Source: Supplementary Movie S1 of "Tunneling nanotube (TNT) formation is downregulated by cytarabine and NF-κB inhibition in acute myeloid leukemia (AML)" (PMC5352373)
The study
The authors look for tunneling nanotubes (TNTs) between leukemia cells from patients and in cell lines, and test which proteins and drugs affect them. They define a TNT as a thin, straight structure, at most 200 nm wide and at least 5 µm long, connecting two cells and hovering above the substratum. Bridges left after cell division are told apart by a midbody.

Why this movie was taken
It is part of the basic description of TNTs in OCI-AML3, a human acute myeloid leukemia line; no drug treatment is stated. These are suspension cells, only semi-adherent on fibronectin-coated wells, so some cell movement is expected. Single panel, live DIC (transmitted light, grey), 63x oil objective; no fluorescent marker. One image every 30 s; the file has about 10 frames and no printed clock. A white arrow added by the authors marks the site of interest. Scale bar 10 µm.

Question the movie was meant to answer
How do thin protrusions and any thin connections between neighbouring cells behave over a few minutes?

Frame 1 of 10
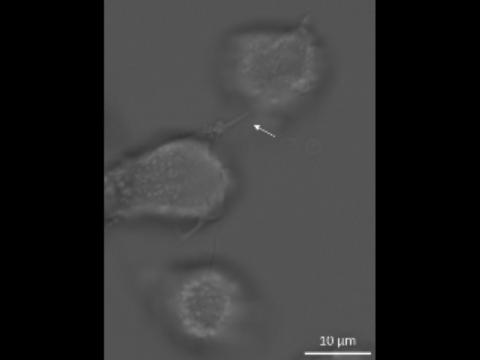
Three OCI-AML3 leukemia cells sit near one another on fibronectin, linked only loosely to the surface, so their spacing depends on weak adhesion and on their actin cortex. Blasts like these commonly push out thin, actin-supported membrane protrusions. From work in other cells, a nanotube can form when such a protrusion reaches and attaches to a neighbour, or when two touching cells move apart and draw out membrane between them. The movie asks which protrusions persist, retract or connect over a few minutes.

At the start, the middle cell is elongated and polarized, with granular cytoplasm toward its narrower side and a smoother, broad end that may contain the nucleus; the other two are rounder and lie partly out of the focal plane. From its upper side, the middle cell appears to send a straight process about 6 µm long toward the upper cell, with a small swelling near its base that could be membrane, cargo or, less likely, a midbody. The arrowed tip fades near the blurred upper cell, so contact is unproven. A shorter, curved process ends freely below. A very faint line spans the gap to the lower cell, possibly a nanotube, but DIC alone cannot show membrane continuity, true width or transfer.

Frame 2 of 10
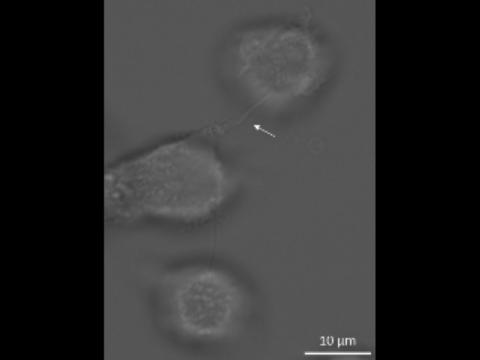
The middle and upper cells now appear to be bridged: a thin, bent process runs about 11 µm from the middle cell's upper margin to the lower edge of the upper cell. If one tip grew, it advanced nearly 5 µm in 30 s, about three times the speed of myosin X-driven filopodia in other cells (about 3 µm per minute, PMC5651867), so growth from the middle cell alone is unlikely. A filopodium from the upper cell may have met the first, which would explain why the strand is now clearest near the upper cell and weakest beside the middle cell's margin. The upper cell also looks slightly sharper, so a focus change may have revealed a distal part already there. Overlap with the cell edge still does not prove fusion or an open channel.

The swelling near the base has spread into an irregular, granular stretch, probably loose membrane or cargo, which makes a compact midbody less likely. The free curved process below is gone, either retracted or out of focus, while the faint line to the lower cell persists along the same path, as expected for a tether anchored at both ends.

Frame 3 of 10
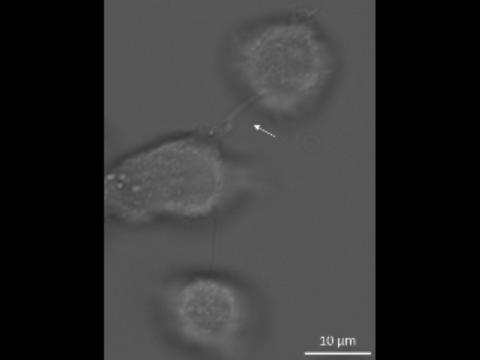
The lower tether seems to be taking up cell movement without breaking: the lower cell has drifted away, widening its gap to the middle cell by about 1.5 µm, yet the fine line still runs straight across. A strand anchored at both ends would behave this way, probably drawing membrane from folds or reserves in the cells as it lengthens. This strengthens the case for a nanotube, though not for an open channel.

The upper bridge behaves differently. It has shifted and now bows, suggesting slack or flexibility rather than a taut strand, and it curves into a small swelling beside the middle cell, with separate granules next to it. The swelling could be pooled membrane, cargo or the end of a process from the upper cell; the last would fit filopodia of the two cells meeting to make the bridge. The middle cell also shows a faint new veil at its broad end, possibly a ruffle or lamellipodium above or below the focal plane.

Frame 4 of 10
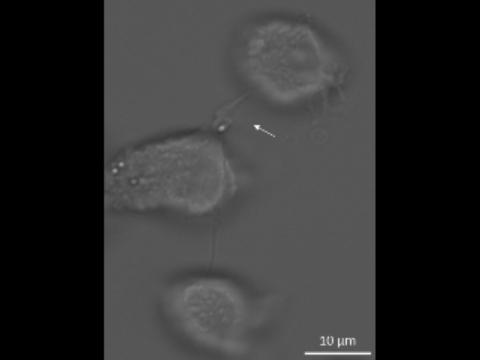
All three cells are now remodelling their edges, while the lower tether persists and the upper bridge still spans most of its gap. The middle cell's faint veil has resolved into a distinct fold about 2 µm beyond its broad end, supporting a ruffle or lamellipodium, probably built by branched actin. The upper cell bears a cluster of spiky, filopodium-like processes on the side away from the bridge, and the lower cell shows a blurred new veil. Some of this may be focus change.

The upper bridge has straightened, perhaps because the upper cell's lower margin has drawn back about 1 µm. Its far end fades just short of that cell's visible edge, so attachment is again uncertain. Near the middle cell it splays into loose strands beside one bright, compact granule, possibly a vesicle or membrane bead; movement along the bridge is not shown.

The lower tether holds its path and length but widens slightly near the middle cell, perhaps at a membrane-rich base.

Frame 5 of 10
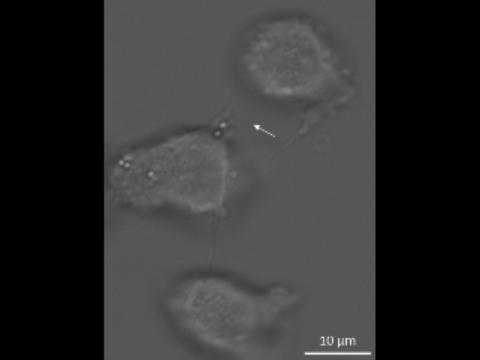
The upper bridge has broken up, more like a transient contact than a stable nanotube. The middle cell keeps only a tuft of strands about 3 µm long, ending well short of its neighbour; the distal part has retracted, detached or left the focal plane. The upper cell's facing margin has hardly moved in this interval, so sudden overstretching is an unlikely cause. Two compact granules now sit at the tuft's base, perhaps retracted membrane or vesicles.

Meanwhile, the upper cell's spiky cluster has given way to a branched, beaded process tapering toward the middle cell, its visible reach extended by several micrometres. Actin-driven extension is likely, though focus may have exposed part of it; contact is not established.

The lower tether persists but now appears as two close strands near the middle cell. The second is very faint, so it may be another nanotube, or one tube doubled by DIC optics and video compression. The lower cell's veil has become a broad, knobbed protrusion, while the middle cell's fold has largely disappeared, so edge remodelling continues on both cells.

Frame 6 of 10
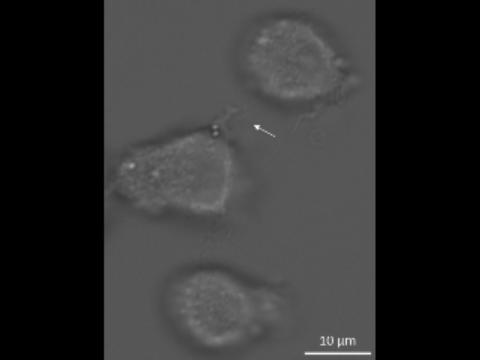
The lower tether is no longer traceable as a continuous strand: only faint, broken traces remain in the gap, where a clear line ran a frame ago. The lower cell has meanwhile rounded, drawn in its side protrusion and moved about 1 µm toward the middle cell. The tether may have ruptured or been dismantled. Slack is possible if earlier stretching had lengthened it, but the gap was at least as short in the first frames, when the line ran straight. Defocus also remains possible, although the cells look about as sharp as when the tether was visible. Neither cell shows a clear recoiled stump.

At the arrowed site, the middle cell's tuft has become a thin, kinked process about 4–5 µm long, still short of the upper cell. Renewed actin-driven extension or refocusing could explain this, and the bend argues against tension between two anchors. The paired granules stay at its base, so they show no transport outward. The upper cell's branched process has shortened by 2–3 µm, probably retracting, though it is also less sharp. The middle cell's narrow end has drawn in while its broad end advanced slightly, suggesting slow movement broad end first.

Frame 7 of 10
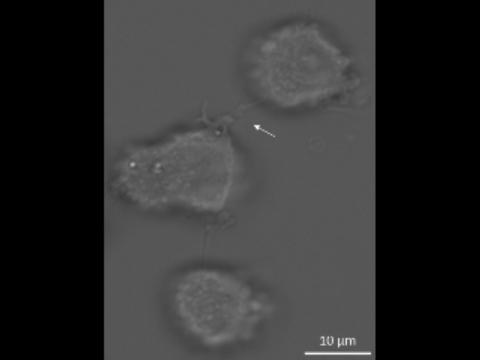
The middle and upper cells are again nearly bridged. The middle cell's kinked process now reaches about 6–7 µm, its faint outer part meeting the blurred lower margin of the upper cell. That margin has also come up to about 1 µm closer as the cell drifted, so renewed contact probably combines actin-driven extension, cell drift and refocusing. Overlap still does not show attachment. A second, free process about 3 µm long has appeared beside its base, so this patch of cortex seems to be a repeated site of protrusion. Only one of the paired granules is now distinct, but its fate cannot be told.

A fine, nearly straight line again links the middle and lower cells, but it runs more than 1 µm to one side of the tether's earlier path, although neither cell has shifted sideways. Either the tether's anchors slid along both margins, or this is another strand, newly formed or newly in focus. It ends near a new knobbed membrane patch beneath the middle cell, which could be local ruffling or membrane left by the earlier tether. The middle cell has meanwhile narrowed at its waist, perhaps through cortical contraction, and the upper cell's branched process has largely disappeared.

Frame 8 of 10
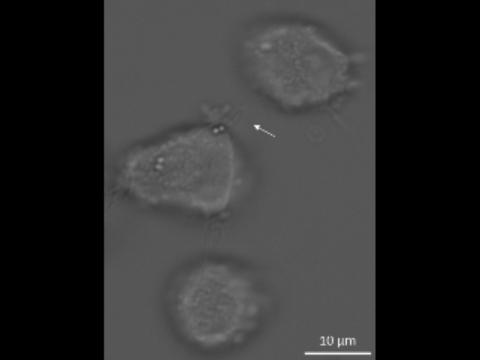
The middle cell has lost its near-contact with the upper cell again: its upper process is now a splayed tuft about 3 µm long, with only a faint strand pointing across the gap. Partial retraction or defocus could explain this, but repeated loss of reach fits an exploratory protrusion better than a stable nanotube. Both granules are distinct again at its base, so the missing one was probably just out of focus last time. The upper cell again shows fine spikes mainly on its far side.

The lower cell has rounded, drawn in its side protrusion and moved its near edge about 1 µm toward the middle cell, while the single line between them has given way to several faint parallel traces. These could be strands of a loosened bundle, slack membrane or one tube out of focus; video compression may add false lines, so they cannot be counted. An approach does not by itself explain the fading, since a single straight tether crossed a similar gap in the first frames. The middle cell's margin forms a small point there, perhaps a membrane cone at the tether's root. Its narrow end has drawn in about 1 µm and its waist has smoothed, probably through cortical contraction.

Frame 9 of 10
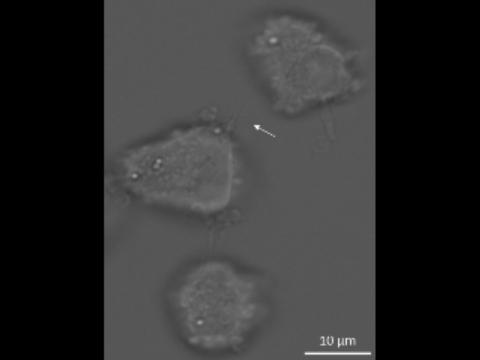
The link at the arrowed site is still failing to establish itself: the middle cell's tuft has separated into a looped membrane swelling and a short forked strand about 2–3 µm long, while the upper cell's facing margin has drawn back about 1 µm, widening the gap. The upper cell has become more angular, probably through cortical contraction, and a smooth rounded region at its far side is probably the nucleus. From its lower edge, a free process about 5 µm long shows two parallel borders, so it may be a narrow membrane sleeve or paired filopodia; it reaches no neighbour.

A lower tether is clearer again, now close to the path it held in the early frames rather than the displaced line of 3 min, with a weaker strand beside it. Its gap has barely changed, so cell approach cannot account for its return. Refocusing is likely, but two or more strands with shifting anchors would look the same. The knobbed membrane near its root beneath the middle cell has enlarged, perhaps through local ruffling. Single granules sharpen in all three cells, suggesting a focal shift rather than new vesicles.

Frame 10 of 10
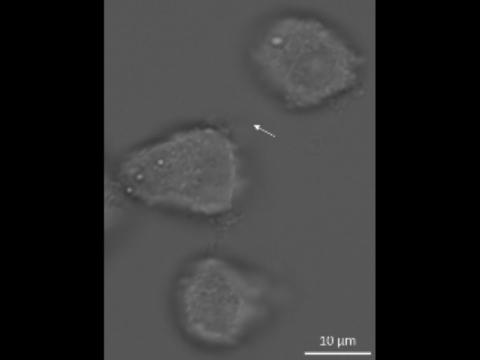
The middle and upper cells end the sequence with no visible bridge: at the arrowed site only a low, blurred fringe of membrane remains on the middle cell, and its looped swelling, forked strand and basal granule are no longer distinct. The upper cell has rounded, its facing margin drawing back by up to another 1 µm, probably through cortical contraction, and its 5 µm free process has vanished. Fine structures fade on all three cells at once, so a focal shift probably contributes alongside retraction. Still, ten frames of intermittent reach fit exploratory, filopodium-like protrusions, with at most a brief nanotube early on, better than a stable nanotube here.

The lower cell has pushed out a broad, blurred veil again, probably an actin-driven ruffle, and its near edge has moved slightly toward the middle cell. Between them the tether is reduced to a faint, broken trace. It crossed the gap continuously for the first five frames, which still makes it the better nanotube candidate. Since then it has come and gone and once lay to one side, so it may be coming apart or being replaced by other strands; its continuity, width and transport are unproven.

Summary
OCI-AML3 cells cling weakly to fibronectin, so cortical contraction and membrane protrusion continually reshape them and change their spacing. Actin probably drives the protrusions, though DIC does not show it.

At 0 min the middle cell extended a straight process toward the upper cell. A thin, bent process nearly or fully spanned that gap at 0.5–1 min, faster than one filopodium would usually grow, so processes from both cells may have met. It still spanned most of the gap at 1.5 min and was a short tuft by 2 min. It came close to the neighbour again at 3 min, shrank to a splayed tuft at 3.5 min and was a blurred fringe at 4.5 min. Meanwhile the upper cell's facing margin drew away by about 4–5 µm.

A finer tether ran to the lower cell for the first 2 min, staying straight as the gap widened by about 1.5 µm. It was lost as a continuous strand at 2.5 min. A line reappeared at 3 min, displaced sideways by more than 1 µm, another at 4 min near the original path, and only a broken trace remained at 4.5 min. Focus changes may explain part of this, but rupture, sliding anchors or several strands could also contribute. The middle cell advanced slightly at its broad end and drew in its narrow end, while all three cells remodelled their edges.

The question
The movie answers this partly. Thin protrusions change within one or two 30 s intervals: they bend, splay, shorten and reappear, as frames 1, 3, 6, 8 and 10 show at the arrowed site. The bridge there (frames 2–3) fits the authors' reading, in the movie's legend, of a nanotube forming from filopodia interplay, but it is short-lived and its attachment is unproven. The legend also says a separate nanotube is demolished, without marking it; the lower tether, continuous in frames 1–5 and broken in frame 6, is the likeliest candidate. The lines in frames 7 and 9 leave open whether it was lost, re-formed or replaced. Rapid turnover does not exclude nanotubes, which a review describes as able to assemble and disassemble in 30–60 s (PMC8833474). No compact midbody is evident on the tether. One shifting focal plane cannot separate retraction from defocus, and DIC cannot prove attachment, true width, an open channel or transfer.

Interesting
First, the middle cell repeatedly protruded from one cortical patch, often with two compact granules at its base. The patch could be a local site of actin assembly or membrane supply. I am moderately sure of the recurrence, but not of what the granules are. Live F-actin, membrane and lysosome markers in fast z-stacks would test this.

Second, the lower tether sometimes looked like parallel lines (frames 5, 8 and 9) and once lay to one side (frame 7), though neither cell shifted sideways then. Neuronal nanotubes are often bundles of thinner tubes (PMC6341166), so a bundle whose strands come and go is possible; DIC, focus and compression could also create lines. My confidence is low; correlative electron microscopy could count the tubes, and laser cutting would show whether they are under tension.

Third, spikes or veils increasingly favoured the same side of all three cells, and the upper cell's spikes shifted there from its top (frames 1–8). This could reflect a shared cue such as medium flow, or coincidence. Confidence is low with three cells; tracking many cells under controlled flow and chemokine gradients would test it.

